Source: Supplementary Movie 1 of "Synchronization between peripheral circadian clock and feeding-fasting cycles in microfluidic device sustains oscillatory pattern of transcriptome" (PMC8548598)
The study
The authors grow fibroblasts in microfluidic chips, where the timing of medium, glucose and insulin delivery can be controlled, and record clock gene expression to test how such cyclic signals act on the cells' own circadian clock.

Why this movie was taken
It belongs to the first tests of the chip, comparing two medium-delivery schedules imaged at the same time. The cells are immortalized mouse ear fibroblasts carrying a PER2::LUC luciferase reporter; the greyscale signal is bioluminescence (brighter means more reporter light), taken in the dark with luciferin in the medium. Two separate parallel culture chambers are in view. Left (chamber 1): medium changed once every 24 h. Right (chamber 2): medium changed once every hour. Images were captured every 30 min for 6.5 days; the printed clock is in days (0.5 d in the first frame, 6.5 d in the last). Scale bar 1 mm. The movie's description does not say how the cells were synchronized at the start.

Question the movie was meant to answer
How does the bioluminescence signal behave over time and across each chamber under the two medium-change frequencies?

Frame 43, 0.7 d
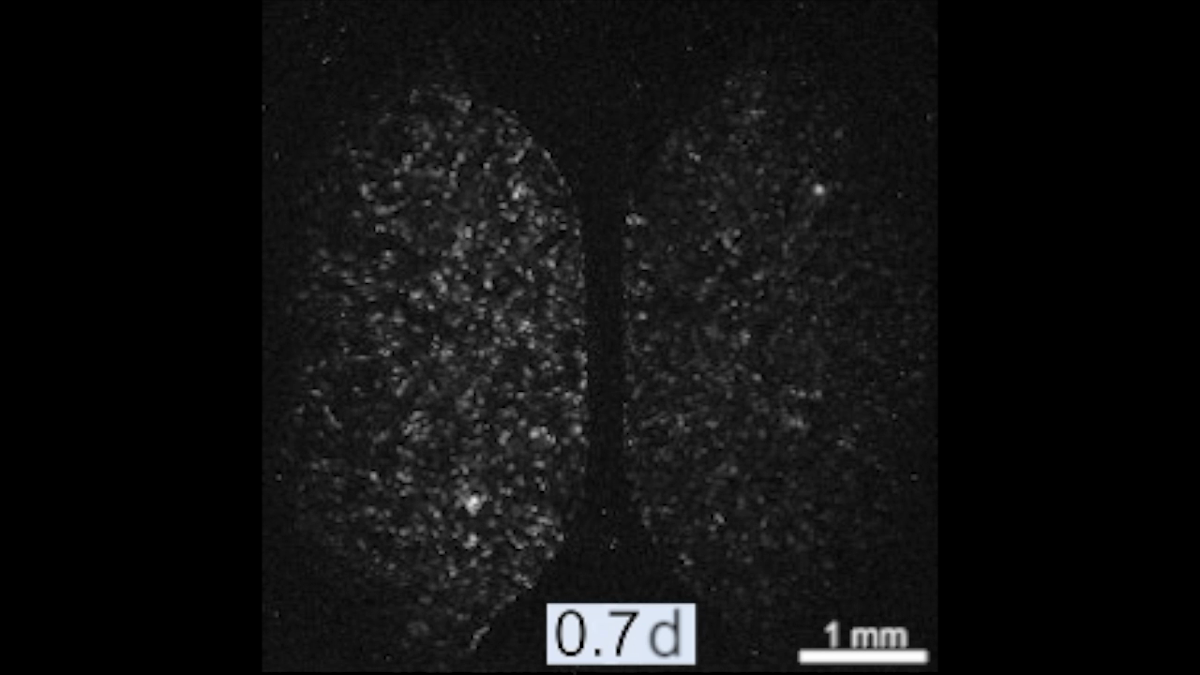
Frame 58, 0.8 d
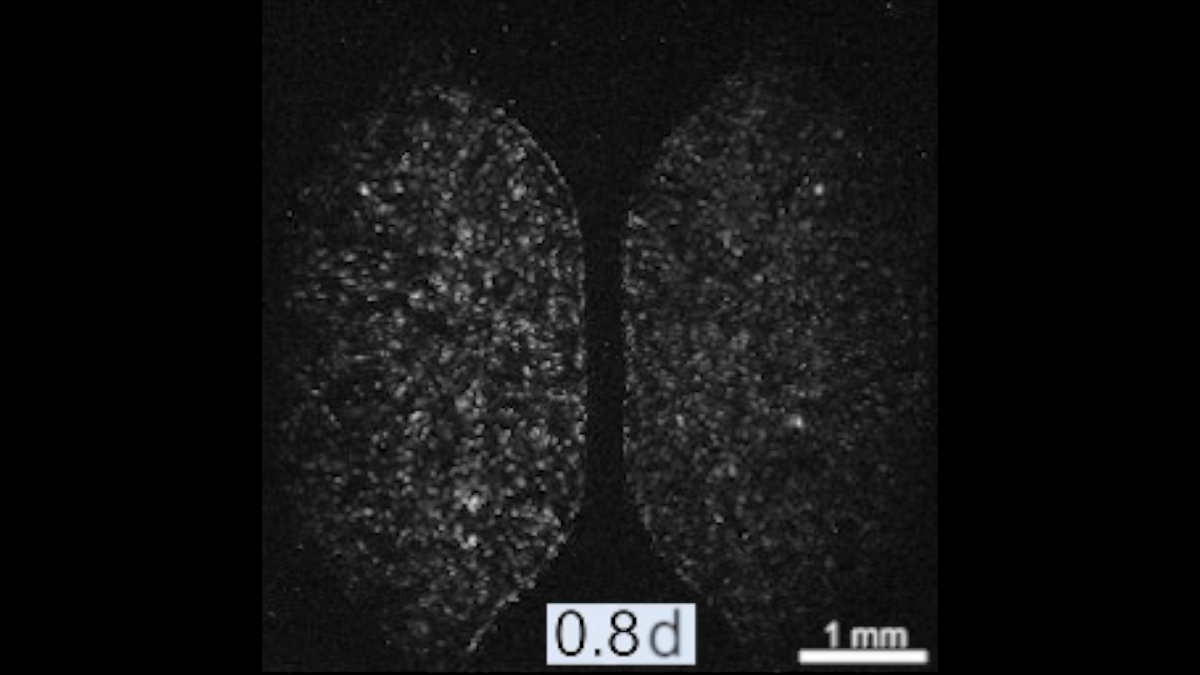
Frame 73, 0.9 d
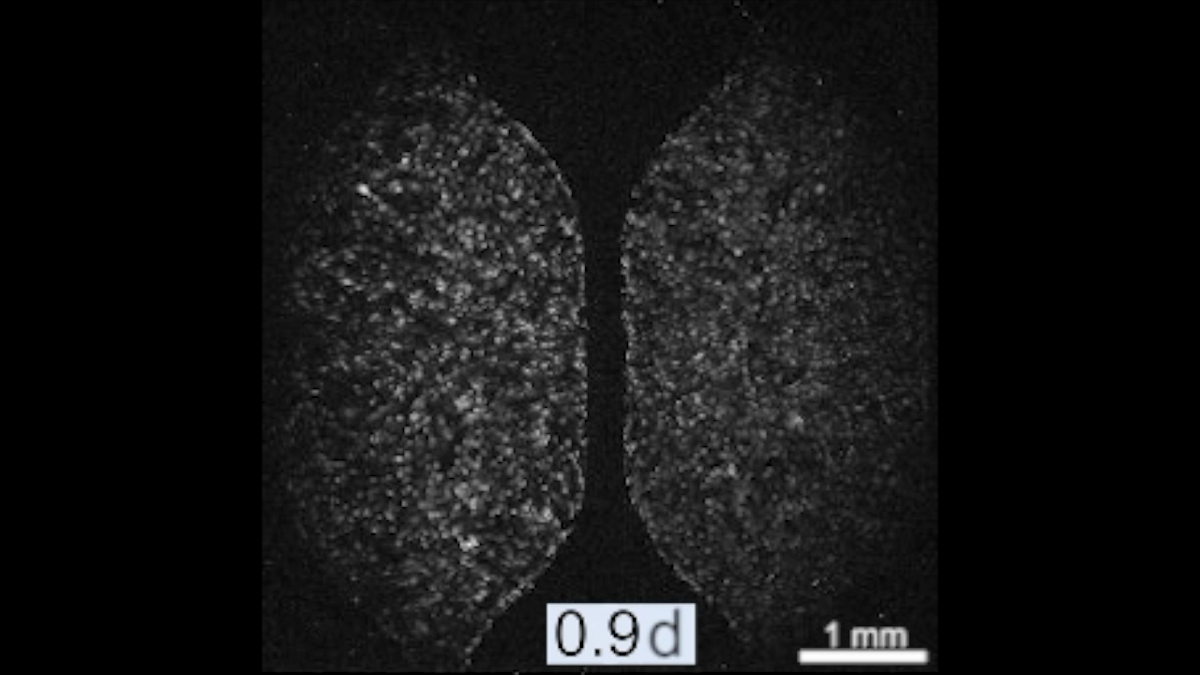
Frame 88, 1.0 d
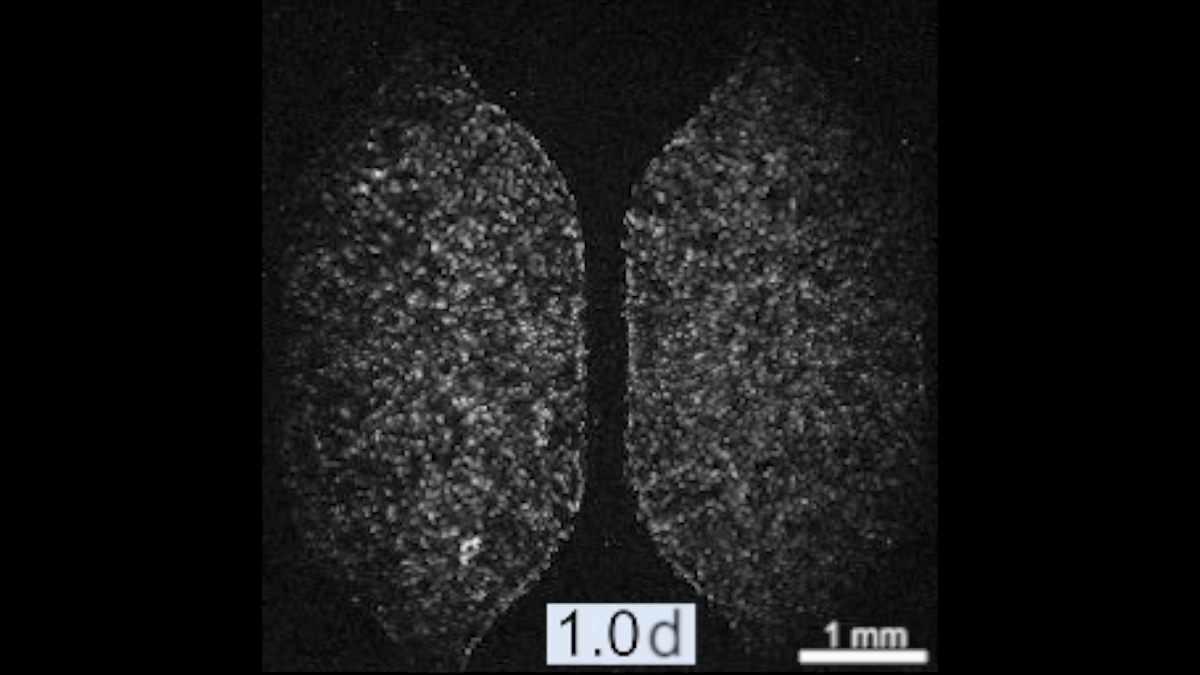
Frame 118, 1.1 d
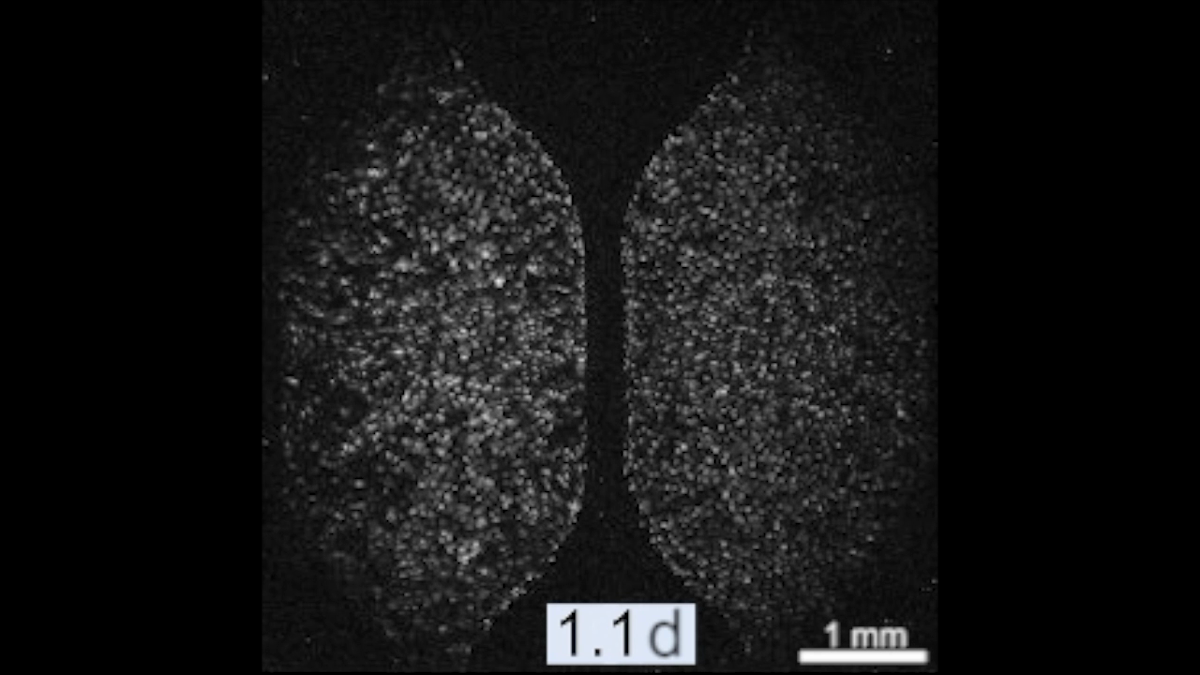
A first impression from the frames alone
Reporter texture alternates with phase: smooth or streaky light on the rising limb, compact round points on the falling limb. Frames: in the hourly chamber the rises at 0.8-1.0, 1.8, 2.7, 3.8 and 4.8 d look diffuse, whereas comparable brightness on the way down (1.1-1.3, 2.2, 3.1-3.2, 4.1-4.3, 5.1 d) breaks into small discrete points. Close views of the once-a-day cells also show elongated streaks near 0.6-0.8, 2.7 and 6.3-6.5 d but round dots near 1.1-1.3 and 2.2-2.4 d. Established: PER proteins are made in the cytoplasm and act in the nucleus. Inference: the light could be moving from the spread cell body to the nucleus within each cycle, so a low-magnification bioluminescence movie may carry localization information. Other possibilities are a daily change in cell spreading, or late-phase cells standing out as their neighbours fall. The contrast is an hysteresis, not simply a brightness effect.

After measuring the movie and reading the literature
Clock reporter light is broader rising than falling
In one movie of fibroblasts with a glowing clock protein, the light forms slightly broader patches while it rises each day than while it falls, even at equal brightness, in all six cycles of one chamber and clearly in the first two of the other; why is untested.

What cannot be settled comes first. Saying the reporter moves into the nucleus needs a nuclear marker or a non-clock luciferase, and neither exists for this movie. The one same-cell test I could run failed its control: spots seemed to tighten through the peak in 12 of 12 events, but followed through troughs the sign did not reverse. I set that test aside.

What is seen is firm in one chamber. I measured the width of spatial structure shared by frames about 70 minutes apart, which removes camera noise. In the right chamber the light is broader on the rise than on the fall at equal mean brightness in 6 of 6 cycles, by 0.58 px at first and about 0.2 px at the end. It holds in 46 of 48 tiles at equal brightness and 44 of 48 at equal contrast. Matching across troughs, so that the fall comes first, gives the same answer in 5 of 5 troughs and 38 of 40 tiles, which excludes a slow trend. Clipping the brightest pixels makes it 48 of 48, so a few bright cells do not make it. In the left chamber it is clear in 2 of 6 cycles, then weak, with a slightly negative last cycle. That chamber also loses phase coherence, 0.92 to 0.31. The elongation part is modest and mainly early.

Saturation, noise, motion and moderate compression do not explain it. Very poor compression could move the width as much as the late cycles do, but not at equal contrast.

The cause is untested. About 10 um of extra blur turns falling texture into rising texture, which fits light from a cell body narrowing to a nucleus; I give this 40%. A daily rhythm in cell spreading, or larger cells running early (simulated), would look alike. The nearest paper, on PER2::VENUS, reports a nuclear signal at all phases with weak cytoplasmic signal in phase, which counts against simple relocation.

The source paper analysed regions, not cells, and shows nothing on texture. I found no paper that does. What is left as new is the rise-fall width difference itself, in this movie. A caution: by period and synchrony the right chamber matches the paper's once-a-day condition, so the movie's chamber labels may be swapped (inference).

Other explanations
1. Rhythm in cell spreading or shape (about 30%). For: the same texture loop would result; texture decays faster on the rise in all 6 right and all 6 left cycles (lag12/lag4, e.g. 0.61 vs 0.73); clock-controlled fibroblast migration is reported (PMC10702818, abstract only). Against: blur from movement itself is only 0.05-0.1 px per 70 min. Spreading is untested.

2. Size-phase mixture or neighbour clustering (about 20%): larger or clustered cells lead. For: a simulated mixture gives the right sign (2.72/2.02). Against: a version driven by a few bright cells is disfavoured, since clipping the brightest pixels strengthens the effect. A general size-phase link is untested.

3. Encoding, display or focus artefact (about 7%). For: compression smooths faint detail, and the late cycles are small. Against: survives contrast matching (44 of 48 tiles); background noise decorrelates in about 4 kept frames; chambers change independently.

4. Brightness alone or a slow trend (about 3%): rejected by matching on mean and contrast and by the trough-centred control.

Medium change as driver: unlikely, because two chambers on different schedules both show it in cycles 1-2.

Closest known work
Nearest: PMC4963210 (opened, passages), PER2::VENUS in SCN and fibroblasts. Same: subcellular PER2 over the cycle in living cells. Differs: fluorescence; no gated entry, nuclear throughout, weak cytoplasmic signal in phase, progressive nuclear accumulation; calls luciferase unsuitable for fast shuttling. Left as new: a phase-locked width difference, rise versus fall at equal brightness, in low-magnification PER2::LUC images.
PMC8213786 (opened, passages): PER2 knock-in U-2 OS cells; nuclear PER2 seen 8-12 h per cycle; weak cytoplasmic signal before nuclear accumulation in some cells, not reliably separable from background.
PMC8795536 (opened, passages): SCN PER2::Venus predominantly nuclear; cytoplasmic without CRYs.
PMC4597257 (opened, passages): KPNB1 carries PER/CRY into the nucleus in circadian fashion; no bioluminescence texture.
PMC3315561 (opened, passages): single-cell PER2::LUC fibroblasts; cell size correlates with rhythm precision; no within-cycle spot shape in the passages read.
PMC3911982 (opened, passages): PER2::LUC hepatocytes; nothing on localization in the passages read.
PMC10702818 (not opened, abstract): circadian cilium length and fibroblast migration.
No paper found in ten searches used such texture as a readout; PubMed Central titles and abstracts only.

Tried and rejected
Same-spot tracking, peaks: at matched core brightness, surround/core was lower after the peak in 12 of 12 events (right medians 0.174 to 0.117, n=587 tracks; left 0.180 to 0.147, n=493). Control through troughs should reverse sign. It did not: left 0.193 to 0.144 (n=390, 6 troughs), lower after in 6 of 6 medians; right 0.166 to 0.161 (n=144, 5 troughs), higher after in 4 of 5 medians but only marginally, pooled p=0.07. So the statistic has a before-after bias that covers the left result. Not used as support.

Tracked half-maximum area, matched core: median lower after the peak in 12 of 12 events, but p<0.05 in only 3 of 6 right (a fourth at 0.05) and 2 of 6 left; in left cycle 1 only 0.48 of tracks were larger before. Same bias applies.

Stacked-spot HWHM: rise>fall in 6 of 6 cycles in both chambers at matched mean, but it mainly follows brightness. Autocorrelation anisotropy: noisy, not phase-locked. Edge sharpness as focus control: too noisy. Single-frame autocorrelation replaced by noise-free cross-covariance.

